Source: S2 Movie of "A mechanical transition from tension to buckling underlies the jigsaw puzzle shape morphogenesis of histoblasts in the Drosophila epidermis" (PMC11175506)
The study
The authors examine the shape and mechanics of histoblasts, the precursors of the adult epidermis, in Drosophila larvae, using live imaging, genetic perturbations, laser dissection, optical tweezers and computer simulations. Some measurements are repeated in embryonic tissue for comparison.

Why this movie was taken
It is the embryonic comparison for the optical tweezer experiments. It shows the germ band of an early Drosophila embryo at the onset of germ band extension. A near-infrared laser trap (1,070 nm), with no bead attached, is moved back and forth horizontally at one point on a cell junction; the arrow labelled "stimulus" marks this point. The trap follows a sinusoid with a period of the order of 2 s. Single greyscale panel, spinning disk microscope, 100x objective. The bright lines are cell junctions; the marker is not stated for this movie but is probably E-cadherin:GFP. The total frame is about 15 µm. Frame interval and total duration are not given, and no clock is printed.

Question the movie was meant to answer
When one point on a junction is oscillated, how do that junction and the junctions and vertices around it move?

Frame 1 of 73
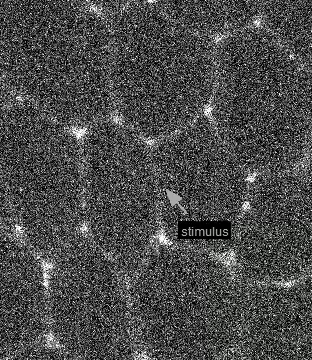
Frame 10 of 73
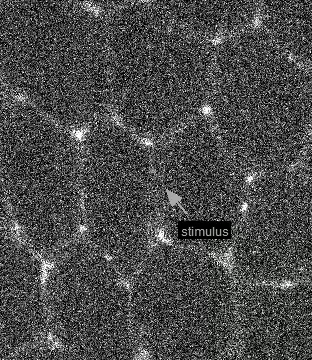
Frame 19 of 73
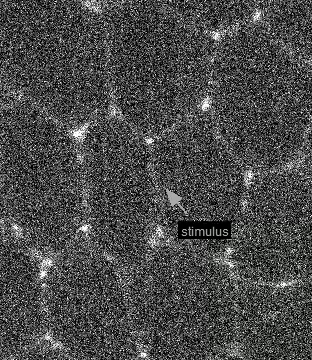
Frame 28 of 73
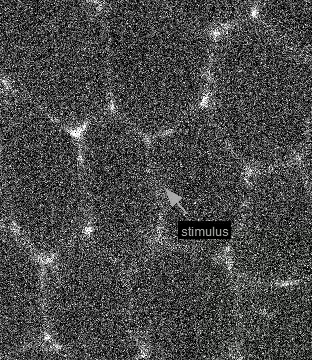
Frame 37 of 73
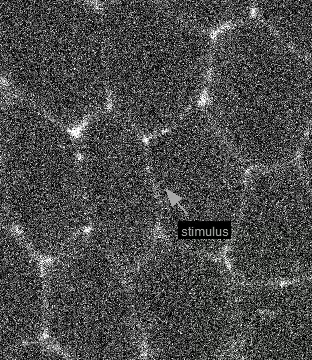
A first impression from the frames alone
Trapped point may be held near a fixed outer limit while the tissue drifts away, so the swing grows on the release side. Seen: the bows are almost all to one side, although the trap path is described as a sinusoid. Judged against the fixed arrow, the outermost position of the target's middle looks about the same in early and late cycles (e.g. frames 17, 29, 40, 48, 58, 68). The relaxed position lies progressively farther toward the parallel neighbour (frames 33, 44, 62, 73). Over the same time both target vertices drift that way by roughly 0.3–0.4 µm. Inference: the trap centre is fixed in the laboratory frame. As the junction's resting line leaves it, the trap pulls the junction back for part of each cycle and then loses hold or is outcompeted by tension. That could explain both the one-sidedness and the growing swing without any fall in junction tension, and would affect any stiffness read from late cycles. By-eye positions on a faint line carry an error of about 0.1 µm.

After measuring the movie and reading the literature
Laser-tugged cell edge swings wider as tissue drifts
In one recording of a fly embryo, the swing of a laser-rocked cell edge grew about threefold while the tissue slid sideways: one turning point barely moved and the other followed the tissue, but the cause is untested and the smooth swing gives no sign that the laser lets go for half of each cycle.

A laser trap rocks one junction of the early germ band. The first reader proposed that the trap holds the junction near a fixed outer limit while the tissue drifts off, so that the swing grows on the release side. The test that would decide this, position against the recorded trap trace, cannot be run because the trace is not supplied. All of what follows rests on one junction and seven cycles.

Much of the description is right. The line oscillates with a period of 10.0 frames and its amplitude rises from 1.0 to 3.2 px, about 0.05 to 0.16 µm. Swings planted at the early noise level are recovered correctly, so the small early swing is real. The inner turning point moves 5.9 px left, like the chord between the vertices (5.6 px); the outer moves only 1.6 px, with an interval that just excludes zero. The outer bow exceeds the inner in all seven cycles, relative to a chord assumed straight. The outer limit is not strictly fixed, being lower after about frame 50.

The proposed loss of hold is not supported. Release for half of each cycle should leave a rectified waveform, but the swing is well described by a sine in both laboratory and chord coordinates. Release for a third of a cycle or less is not excluded. In simulations, a junction leaving a finite-range trap usually swings less, and none of 8,796 draws reproduced the data. Nearly all matching draws had the junction drifting into the trap, but with a bow opposite to that seen.

Drift itself is not cleared. Growth tied to time, to an early plateau, or to chord position fits equally well. The histoblast movie, with little drift, keeps a constant swing, but differs in tissue and stage too.

One further signal is local: line contrast rises at the stimulus but not at four other levels of the same junction or on neighbouring junctions. The histoblast movie shows no such rise. I favour gradual improvement in the trap's hold, by alignment, focus or gathering of material, added to ordinary tissue drift. That is inference; softening is not excluded.

The paper uses this movie only to show that oscillation does not propagate. Its S5 kymograph holds the same trace without comment. Junctions lost from bead-free traps, and organelles doing the pushing, are known in chick; the founding fly papers could not be opened. This is a caution about reading stiffness from such a recording, not a new biological effect.

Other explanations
1. First reader's: lab-fixed trap, junction leaves it and hold is lost in each cycle (about 15%). For: outer limit nearly stays while the inner tracks the chord; amplitude follows chord position as well as it follows time. Against: late second harmonic 0.22±0.17 px on a fundamental of 2.68, and 0.08±0.22 on 2.04 relative to the chord, where half-cycle release should give a ratio of 0.42; half-cycle release fits worse (chi2 86.7 against 58.9). Release for a third of a cycle or less (59.3) is not excluded. Simulated spring, drag and finite-range trap: moving away gave a median amplitude ratio of 0.85, >1.5-fold growth in 4%, and 0 full matches in 8,796 draws; this depends on the model chosen. An ideal linear trap gives no growth (theory).
2. Junction drifts INTO the trap centre from the outer side (about 20%). For: 31 of 32 simulated matches. Against: 0 of those 31 ended with an outward bow, as measured, unless the resting junction is curved.
3. Trapped organelle pushing from one side (about 5-10%): seen in chick. Half-cycle contact is disfavoured by the sinusoidal waveform.
4. Softening or falling tension (about 10-15%): gives sinusoidal growth; does not by itself predict the local contrast rise; tension was not measured.
5. Tracking noise (under 3%): rejected by the recovery test.

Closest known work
Nearest opened: PMC7033729 (passages, not the whole paper), chick epiblast, bead-free junction trapping, including a sinusoidal protocol. Same: junctions can be lost from a moving trap, depending on trap stiffness and tension, and trapped organelles often do the pushing. Different: mainly single pulls; the passages read describe no lab-fixed outer limit, tissue drift or swing growing from cycle to cycle. What is left as new is only that description in one junction. PMC11175506 (source, opened): plots the kymograph without comment. Bambardekar 2015 and Clément 2017 (fly, same method) were not found in the open collection, so they may already contain it. A check tried one id from memory and failed.

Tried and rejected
Early noise as the cause of growth: planted swings of 0 to 3 px are recovered correctly. Global wobble: far points oscillate only 0.24 to 0.40 px. Half-cycle release or an outer-capped waveform: worse than a sine. Finite-range trap with the junction leaving: no match (a vectorised run failed; a coarse grid in a check gave 15 of 720 matches, all starting outside the trap centre and drifting inward). My own earlier argument that growth stops while drift continues: withdrawn, as plateau and drift models fit equally. Vertex brightness as a focus gauge: mixed, inconclusive.

